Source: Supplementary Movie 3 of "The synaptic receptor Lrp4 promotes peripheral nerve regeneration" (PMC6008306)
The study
The authors use a laser to cut single spinal motor nerves completely in living zebrafish larvae, 5 days after fertilization, film the nerve afterwards, and test what the synaptic receptor Lrp4 does in regrowth. A spinal motor nerve holds about 60 axons.

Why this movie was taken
It shows a nerve in an lrp4 mutant (labelled lrp4-/-), to be compared with movies of wild-type siblings. All motor axons express GFP (mnx1:GFP), shown here in grey; no other cell type is labelled. Single panel, lateral view. The first frame is the intact nerve before the cut ("pre-lesion"); the time lapse then starts about 10 h after the cut and runs to about 20 h, with a printed clock in minutes (last frame 1200 min). The proximal nerve stump is at the top of the image; the ventral targets lie towards the bottom. Coloured arrows, if present, were added by the authors. Scale bar 10 µm.

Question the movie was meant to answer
How do motor axons behave at the proximal stump and across the injury gap in the hours after a cut when lrp4 is mutated?

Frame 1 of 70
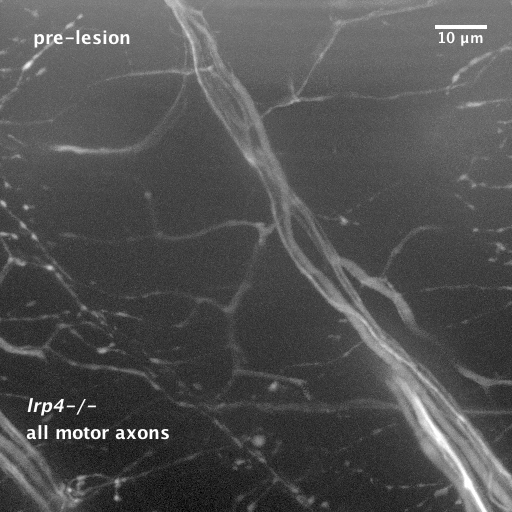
This is an intact spinal motor nerve, the cable through which motor neurons in the spinal cord drive the trunk muscle of one body segment. About 60 axons run in it, from the cord dorsally to the ventral muscle. GFP under mnx1 control fills the motor axons only, so the muscle fibres and the Schwann cells expected to ensheath the nerve are present but unseen. The axons travel bundled, and the trunk separates into strands that rejoin further along. Thinner branches leave the trunk to spread across the muscle, some carrying beads that are probably synaptic varicosities. One axon or small group is much brighter in the ventral part, probably reflecting more GFP or larger calibre. Part of a second nerve, probably from the neighbouring segment, lies at the ventral edge.

Lrp4 is known from other work as the muscle receptor for nerve-derived agrin, acting with MuSK to assemble neuromuscular synapses. Here it is mutated, yet this nerve has formed a continuous, branched trunk with no obvious breaks or fragments, so any later failure would not simply reflect a missing nerve. The cut will detach the distal axons from their cell bodies. The test is whether axons at the proximal stump can sprout, cross the gap and follow the old path without Lrp4.

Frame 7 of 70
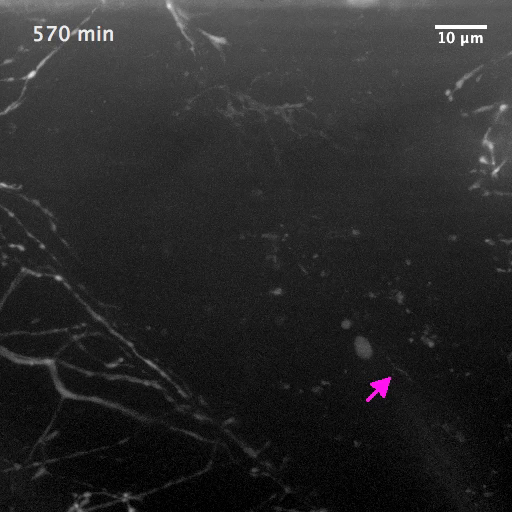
By 570 min after the cut, the detached part of the nerve has degenerated and been largely cleared. The continuous trunk and most of its side branches are gone, leaving scattered GFP-positive fragments and a few rounded bodies along the old path. This fits Wallerian degeneration, in which axons cut off from their cell bodies break up. The larger oval body may be a phagocyte filled with axon debris or a swollen axon remnant. Branches near the neighbouring nerve remain continuous and bright, so bleaching cannot explain the loss.

The proximal stump survives as short, tapering, splayed processes, and about 10 µm beyond it lies a faint, tangled web of fine processes. These are probably early sprouts exploring several directions, although their link to the stump is not visible. The authors' arrow marks a very thin process roughly 70 µm from the stump, on the old ventral path. It could be a pioneer axon that has already crossed the gap or a distal remnant; whether it extends will help decide.

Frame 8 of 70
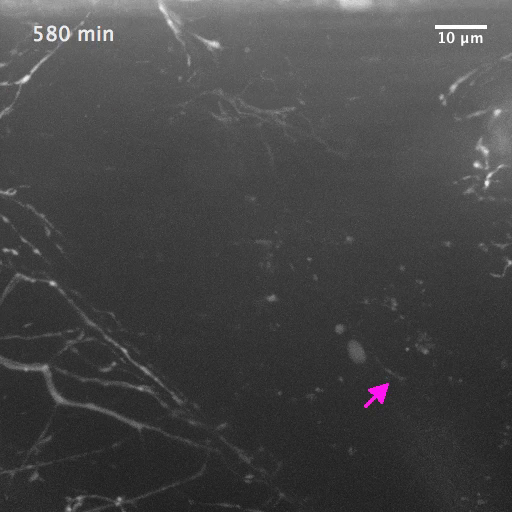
Over these 10 minutes the regrowing axons remodel their fine endings more than they advance. At the stump, one process keeps about the same reach, but its spread, angular tip has rounded into a compact bulb, as a growth cone might when it pauses. In the web beyond, fine branches running ventrally and obliquely away from the old path stand out more clearly. This fits sprouts probing several directions, although a small focus change could also reveal them. Faint specks now lie between stump and web, but no continuous link is visible.

The arrowed process persists and can be traced further back toward the oval body, yet its ventral tip has not clearly advanced relative to that body, so pioneer axon versus remnant remains open. The oval body and most debris keep their arrangement after the whole field drifts, so there is no obvious further clearance in this interval.

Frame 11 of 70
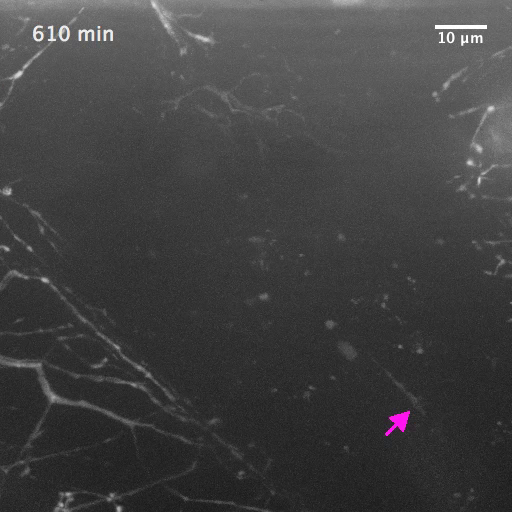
The arrowed process is now behaving as a growing axon: over 30 minutes its tip moves about 8 µm further ventrally from the oval body, roughly 15 µm per hour, while the oval body and surrounding debris largely keep their arrangement. It lengthens along the old nerve path and ends in a slightly broadened tip, probably a small growth cone. A degenerating remnant should shrink or fragment, so this favours the pioneer-axon reading. An arm of a debris-filled phagocyte is less likely given its thin, straight, directed growth. The link back to the stump remains unseen, perhaps too thin or out of focus, so the crossing itself is inferred. If that reading is right, at least one axon can cross and extend without Lrp4, perhaps guided by unlabelled Schwann cells.

Nearer the cord, the stump processes change shape with little net advance. The web sprouts rearrange into curved branches, still without visibly joining the ventral path.

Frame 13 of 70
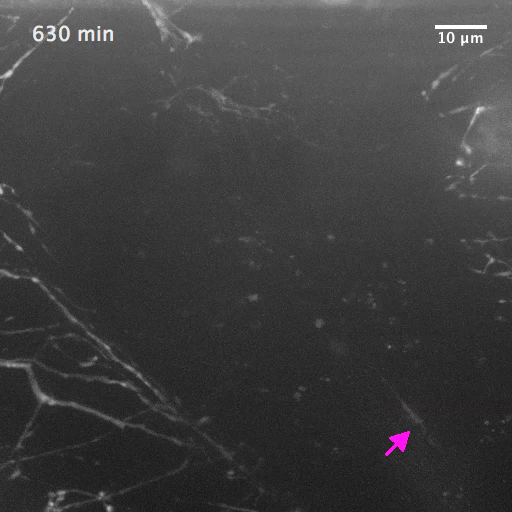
The pioneer axon keeps growing ventrally along the old nerve path without a visible pause. Its broadened front advances about 4 µm past the surrounding debris in 20 minutes, near its earlier pace, and a fainter thin process now reaches a few µm further. This spindle-shaped front with a fine leading extension fits a growth cone probing ahead of its consolidated shaft, although neither its cytoskeleton nor its substrate is visible.

Behind the front, the shaft fades toward the oval body, which itself dims and blurs steadily while the round body beside it stays distinct. A change in depth could explain both; digestion of GFP in a phagocyte might also dim the oval body. The hidden shaft leaves the axon's link to the cord inferred.

The stump processes still make no net advance, though one ending has splayed into a broader, branched tip. The web sprouts rearrange locally, so this progress without Lrp4 is confined to the lone pioneer.

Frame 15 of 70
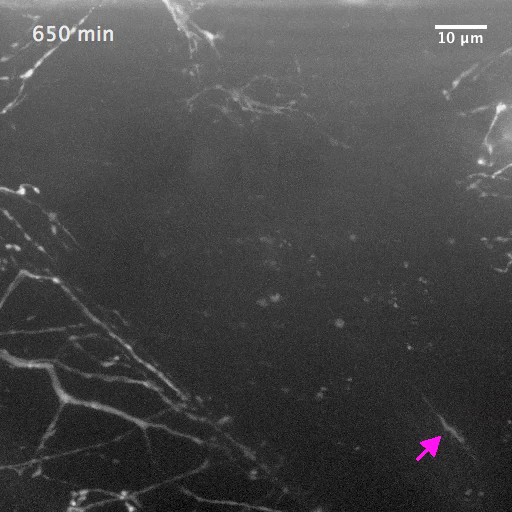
The pioneer axon's front keeps advancing: relative to the surrounding debris it has moved about 5 µm ventrally in 20 minutes, still near 15 µm per hour and along the old nerve path. Midway the front splays into a broad, faint fan. It then narrows to a sharp spindle with a fine leading process, as expected if a growth cone spreads to probe and then consolidates in the favoured direction, though a focus change may add to the sharpening.

The traceable shaft has also faded from behind, so the visible length stays near 15 µm. A shaft leaving the focal plane would explain this, but a detached moving segment is not excluded. The oval body is no longer detectable, although neighbouring axons look brighter.

Near the cord, faint beaded strands now nearly bridge stump and web, strengthening the idea that the web consists of stump sprouts. One fine process extends obliquely from the web, off the old path. Because the whole view is brighter, these may be newly revealed rather than newly grown.

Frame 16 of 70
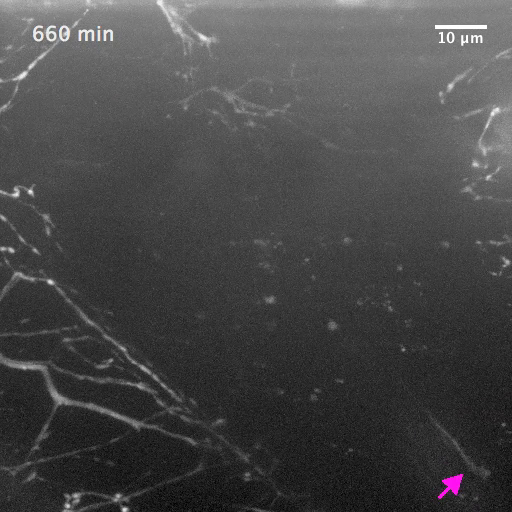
The pioneer axon makes its quickest advance so far. Relative to the debris, its broad front moves roughly 7 µm ventrally in 10 minutes, while the extreme tip gains only about 4 µm. The front therefore catches up with the fine leading process seen before, as expected if a growth cone fills the path its probe has tested. The spindle is gone, leaving a thin, even shaft ending in a small, slightly bent, lobed tip. The cone has probably re-spread there and may be testing a new heading.

The visible rear also shifts forward by about 3 µm, so continuity with the cord remains unproven and a detached moving segment is still possible.

Near the cord, the web's oblique process can now be followed about 10 µm further off the old path. Such a jump would be very fast for growth, so part of it may have come into focus. The stump endings reshape without clear advance.

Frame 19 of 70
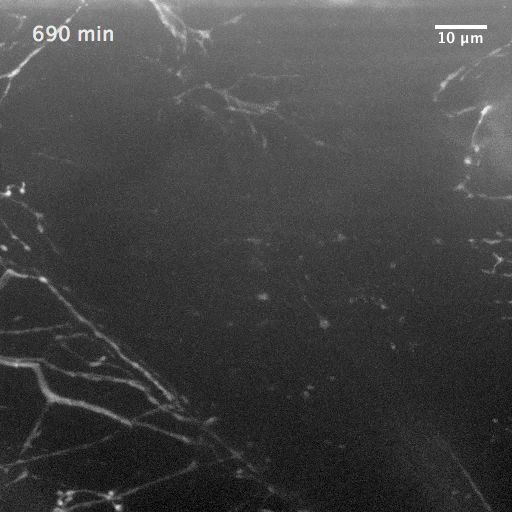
The pioneer axon keeps growing ventrally and takes its tip out of view at about 680 min. Relative to the debris it gains at least 8 µm in 30 minutes, so it holds 15 µm per hour or more. The bend at the tip seen before did not become a turn, as the shaft behind it runs straight along the old nerve path. The visible rear again fades forward, so its link to the cord is still unproven. From here the tip's fate cannot be followed.

Nearer the cord, the stump axons explore without choosing the ventral route. One ending now bears a branch about 8 µm long, directed sideways and back toward the cord. In the web, one process has straightened laterally and short branches point ventrally. The far part of the oblique process has faded, through retraction or loss of focus.

A faint thread now leads from the dorsal side to the persistent round body on the old path. This could be a second regrowing axon or a thin remnant; movement of the body will tell.

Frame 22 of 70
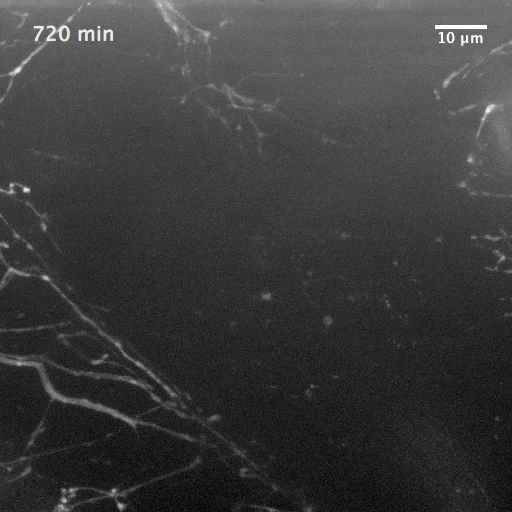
The stump's axons now appear to feed the web directly. Two fine strands, beaded in places, run ventrally from the stump and almost reach the web's arched processes, which supports the view that the web is made of stump sprouts. The stump's sideways branch, which pointed back toward the cord, has shortened to roughly half, while short web branches pointing ventrally are longer or clearer by a few µm. This fits exploratory sprouts being extended and pruned, with no net advance down the old path yet.

The pioneer's visible shaft fades from behind, but it does not move off: it stays on its straight course to the edge of view until 710 min and leaves a very faint trace there at 720 min. An axon lays down a stable shaft behind its tip, so this fits a shaft sinking partly out of focus better than a moving cell. Its link to the cord, and thus the crossing itself, is still unproven.

The thread at the round body was briefly clearer, then disappeared, and the body kept its place among the debris. It is therefore probably not an advancing growth cone. It lies in line with the pioneer's track and could be part of the same shaft.

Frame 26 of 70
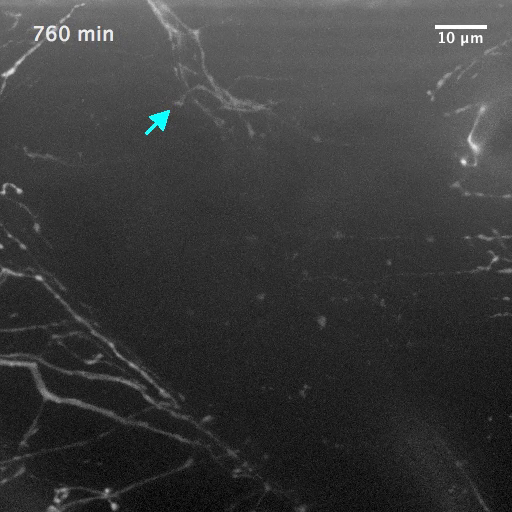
The stump's axons are now directly continuous with the web, so the web is indeed made of stump sprouts. From 730 to 740 min one sprout runs unbroken from the stump into the web's laterally directed branches, and it brightens through 760 min. This fits thickening of the shaft or further axons joining it, although focus may contribute. A second strand reaches the arch beside the authors' arrow. The arrowed sprout ends in a small swelling, probably a growth cone, but makes no clear advance.

The sprouts' connection is thus strengthening along a course that leaves the old ventral path, while a branch pointing ventrally loses its fine tip. Growth capacity therefore persists without Lrp4, but direction is not yet settled.

Far down the old path, the pioneer's shaft is distinct again from 730 min, a thin straight thread traceable for about 10 µm and, by 760 min, nearly 20 µm up to the edge of view. A shaft that remains after its tip has passed supports an axon over a moving cell.

Two thin, partly beaded processes now stretch about 30 µm from neighbouring branches toward the denervated territory. Their sudden appearance favours a focus change; they could be collateral sprouts or spared axons.

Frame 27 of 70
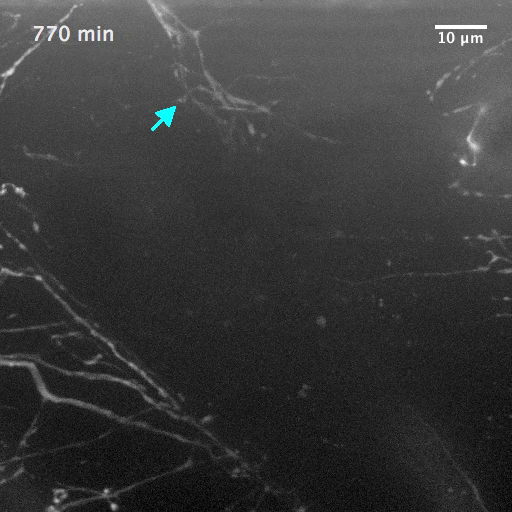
The stump's sprouts are probing more on their ventral side while their lateral bundle loosens, so they have not yet committed to a route. The bundle that had brightened laterally now resolves into at least two strands that diverge near their ends. Its earlier brightening was therefore probably several axons lying together rather than one thickening shaft. Below it, short branches and small separate swellings reach about 2 to 3 µm further ventrally, as expected for fine exploratory endings, though the faint links between them are unclear.

The authors' arrowed sprout is not advancing: its swelling is smaller and dimmer, and its tip has drawn back by perhaps 1 µm, which fits pausing or slight retraction.

The two long processes from neighbouring branches lose their far ends, and debris nearby dims with them, so a focus change explains this better than retraction. The oblique process beyond the web is clearer again, perhaps for the same reason.

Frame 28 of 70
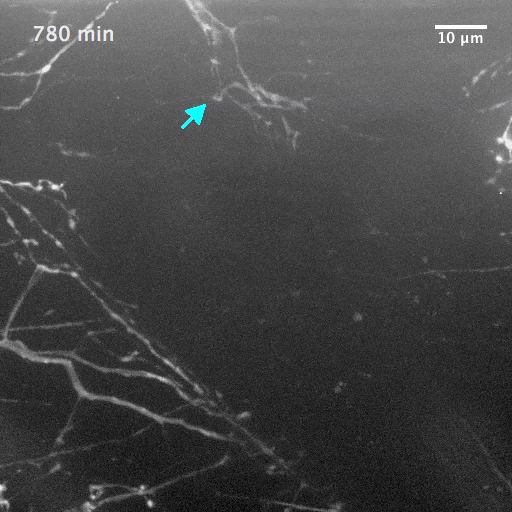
The stump's sprouts keep remodelling locally without advancing as a group. On the ventral side of the web, the separate swellings seen before now join into one continuous, forked process. This makes them more likely to be varicosities or a growth cone on a thin sprout than loose debris. Its tip reaches only about 1 µm further relative to the debris, so the change is mostly better visibility or thickening, and a neighbouring fine branch fades.

The lateral bundle holds its reach. The arrowed sprout is again a compact, brighter knob, shifted by less than 1 µm, so its earlier dimming was probably not the start of a retraction.

At the stump, a faint sideways branch, angled slightly back toward the cord, can again be traced for about 8 µm. It may have regrown after its earlier shortening, but neighbouring axons also look sharper, so focus could have revealed it. Branches newly visible in the neighbouring territory come into view as the whole field drifts, not through growth.

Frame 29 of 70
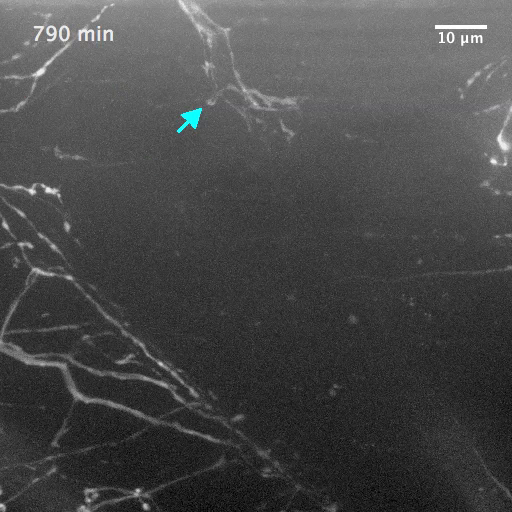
The stump's axons are still extending and pruning fine endings without adding net length. On the ventral side of the web, the forked process has lost its thin ventral tip and ends about 2 µm short of its earlier reach relative to the debris, leaving a compact, bent ending. This probably reflects filopodia or a thin growth-cone extension being withdrawn, although several other faint processes around the web also dim, so some of the loss may be focus. A neighbouring short branch still points ventrally. So far, the ventral probes have not been stabilised into a lasting shaft.

The lateral bundle keeps its course and thickened end, with no advance. The arrowed sprout stays a small knob, shifted by well under 1 µm, which fits a paused growth cone. The stump's sideways branch persists as a faint, slightly swollen process, so it is not being pruned in this interval.

Far down the old ventral path, the pioneer's shaft stays in place as a thin straight thread, but no second axon is seen joining it. Main branches of neighbouring axons hold their shape as the field drifts.

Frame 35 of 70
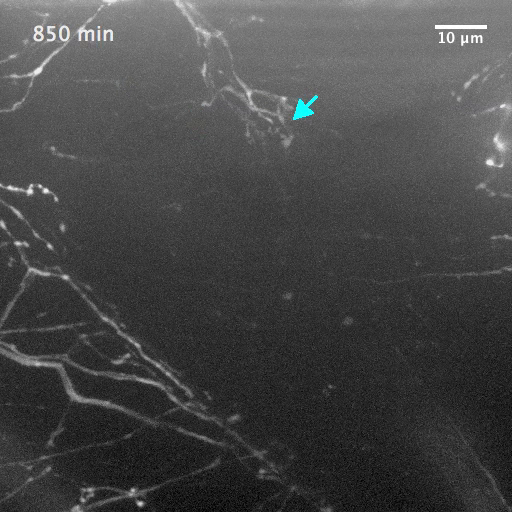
The stump's axons are redistributing growth from the lateral bundle to ventral branches, but hardly lengthen. At 810 min the bundle's lower strand bends away and joins the ventral ending in one continuous shaft, where the authors place a new arrow. Within 10 minutes this shaft thins and breaks up visually. By 840 min a different link reaches the ending from the bundle's tip, and at 850 min it is fainter again. The lower strand now runs obliquely ventrally, leaving a mesh of short branches between the two strands.

This fits repeated branching and pruning without consolidation, although overlapping axons at different depths could mimic some of the reconnections. The ventral ending itself persists as a small club, probably a growth cone, and gains only 1 to 2 µm in an hour relative to the debris. The formerly arrowed knob stays in place, with a faint process about 10 µm long still reaching sideways from it. Axons here can therefore turn ventrally without Lrp4, but none of these sprouts has visibly crossed the gap.

Far down the old path the pioneer's shaft persists, carries bright swellings at 830 to 840 min, and short stretches become visible behind it toward the round body. This supports a lasting axon there, though not yet its link to the stump.

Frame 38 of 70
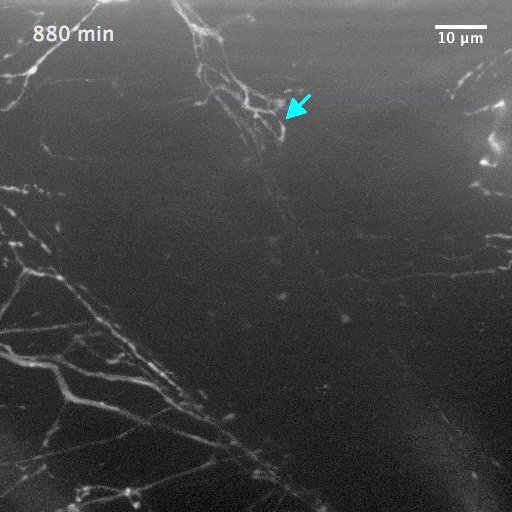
The pioneer's shaft breaks up far down the old path. Straight and unbroken at 850 min, it bears bright swellings at 860 min and is reduced to a row of short pieces and one large bead at 870 to 880 min. Nearby debris keeps its brightness meanwhile, so focus alone does not explain the change. It resembles the beading that precedes axon fragmentation; this stretch may be cut off from its cell body or being pruned, and the movie does not show which.

Nearer the cord, very fine, partly paired processes run ventrally from just beyond the web for about 30 µm, one of them leading toward the persistent round body. They become traceable piecemeal over 20 to 30 minutes with no advancing tip, far too fast for growth at the earlier 15 µm per hour, so existing axons have more likely been revealed. They lie in line with the pioneer's track, so an axon has probably crossed, although the joins at the web and beyond the round body remain unclear.

In the web, the mesh of short branches resolves into several roughly parallel strands pointing ventrally, toward the new thread. The arrowed ending keeps its reach but changes from a club to a curved process linked to the bundle's tip. Without Lrp4, some sprouts thus probably take the old route while others still probe locally.

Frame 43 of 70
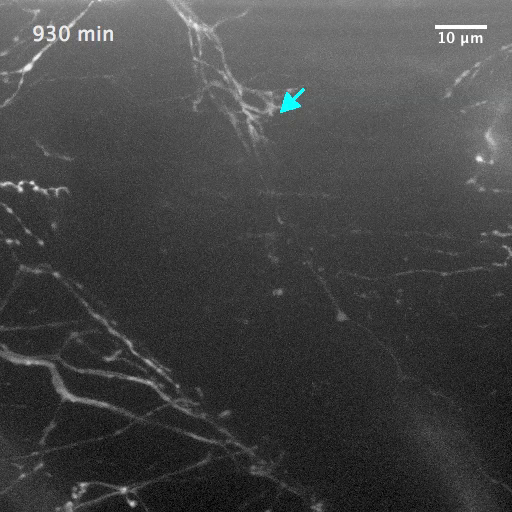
At least one of the stump's axons has very probably crossed the gap without Lrp4. Between 910 and 920 min a thin process can be followed, with faint stretches, from the web's ventral edge to the round body, and by 930 min on for nearly 30 µm along the old nerve path. Separate stretches beyond the body were already visible at 890 min, with no tip advancing between them, and debris nearby dims as they appear, so a focus shift has probably revealed existing axon. The body, now drawn out where the process meets it, may be a varicosity on this axon or debris beside it.

Further ventrally, the beads of the broken shaft have mostly vanished by 910 min. A second thin process is then seen close to the same course, bending aside at its far end; it could be a neighbouring axon or a branch of the one that crossed.

At the stump, the arrowed sprout, which lies off the old path, is being withdrawn: it thins, briefly becomes a short rod, then by 930 min has drawn back about 5 µm. The central strands meanwhile converge into a brighter, tapering ventral bundle aimed at the process. They may be following the pioneer or unlabelled Schwann cells.

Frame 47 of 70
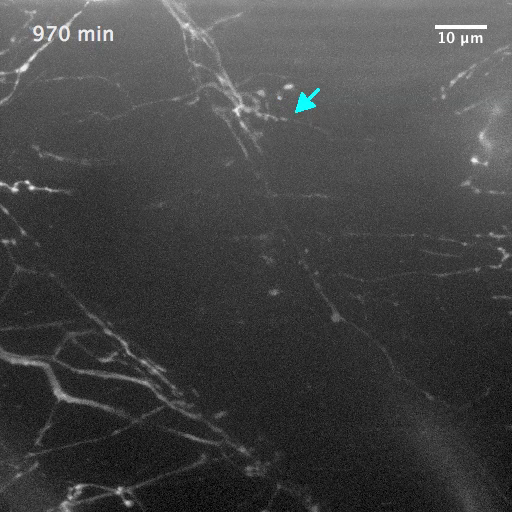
The stump's axons are investing off the old path as well as along it, so any preference for the ventral route is weak. The authors' arrowed ending curls into a loop by 950 min, then straightens into a beaded process pointing laterally. A fainter thread reaches several µm beyond it by 970 min, probably new growth, though part of the thread was visible at 950 min. Small bright swellings nearby could be varicosities or fragments of pruned branches.

On the opposite side, the faint process that has long extended sideways from the web is now a sprout about 20 µm long that forks toward the neighbouring segment. Its first 10 µm or so were visible before this interval and the rest appears along its length, so focus probably revealed it; a neighbour's axon entering the web is also possible.

The ventral process is nearly traceable from web to round body at 950 to 960 min, and is clearer beyond it at 970 min. This strengthens the case for crossing without Lrp4, but many sprouts remain misdirected.

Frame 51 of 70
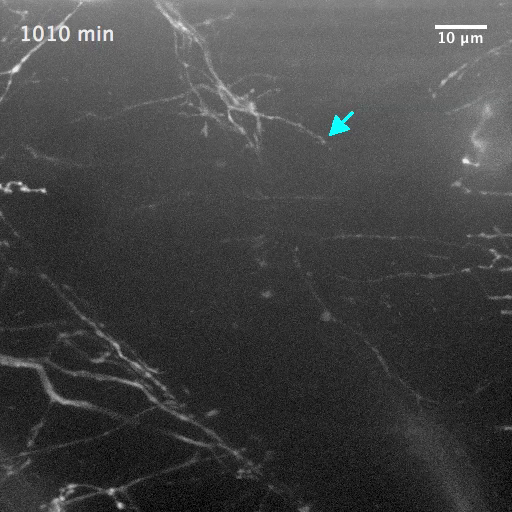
One stump axon is now committing to a lateral, off-path course and extending along it. The authors' arrowed process follows the route of the faint thread seen ahead of it at 970 min, its clearly visible shaft gaining roughly 10 µm relative to the debris by 1000 min. A growth cone probably explored with a thin leading extension, which the shaft then thickened behind. A kink at 990 min smooths into a gentle ventral bend, so the axon may be correcting course, yet it remains well off the old path. By 1010 min its fine tip has shortened slightly to a small swelling, consistent with a pause.

The web's ventral strands rearrange without net advance, one losing its straight shaft as short sideways branches appear nearby. The separate swellings dim in turn, which fits clearance of pruned fragments, though focus may contribute.

Beyond the round body, the ventral process keeps a stable course, as an established axon would. Without Lrp4, growth itself persists, but sprouts still differ in direction.

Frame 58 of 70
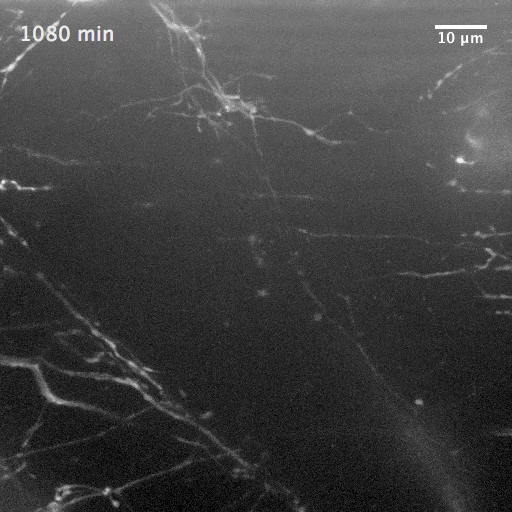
The stump's axons are consolidating two routes at once, one off the old path and one along it. The lateral axon gains about 5 µm by 1020 min and then stalls, while its shaft thickens. From 1060 min a swelling stands out along it, and by 1080 min a fine, arched process about 18 µm long leaves from there, probably a new side branch. Its patchy, sudden appearance suggests focus contributed.

In the web, the cluster of ventral strands thins, while one slender process becomes traceable from 1060 min from the web's ventral edge toward the round body. This supports an axon having crossed without Lrp4, although faint stretches remain. A second fine process meets it beyond that body.

A bright round body turns up beside this axon far along the ventral path at 1050 min. It lies about 21 µm nearer the cord at 1060 min, then about 10 µm further ventrally in each of the next two frames, staying within about 3 µm of the axon. If it is one object, its speed of 1 to 2 µm per minute and its reversal rule out axon growth. Debris carried by an unlabelled motile cell is likely; a swelling carried inside an axon is possible.

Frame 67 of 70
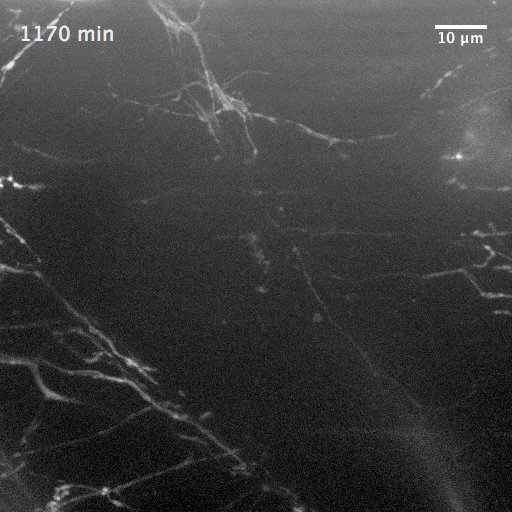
The stump's axons keep pursuing both routes, but they have not gathered into a new ventral nerve. The lateral axon changes its branching: the arched process beyond its swelling lengthens to about 20 µm at 1090 min and is lost by 1120 min, a short ventral twig appears from 1130 min, and by 1170 min a shaft reaches about 10 µm past its earlier tip. This fits selection among competing branches.

On the old path, the crossing axon is at its most complete. At 1150 to 1160 min it can be followed almost without a break from the web's ventral edge past the round body and on ventrally. This is the best evidence yet that a stump axon has crossed without Lrp4. By 1170 min the stretch just beyond the web is lost again, while the rest holds its course, so its link to the stump is probably only intermittently in focus. No growing tip is seen following along it.

Two web sprouts on the ventral side stand out by 1170 min. One gains about 4 µm; the other ends in a small knob, probably a growth cone, near where a bright tip lay at 1090 min.

The bright body, if single, is about 17 µm nearer the cord at 1090 min, lingers for 20 minutes, then moves about 12 and 24 µm ventrally in successive frames and is not seen after 1130 min. Such reversals favour debris in a motile phagocyte over a travelling axonal swelling.

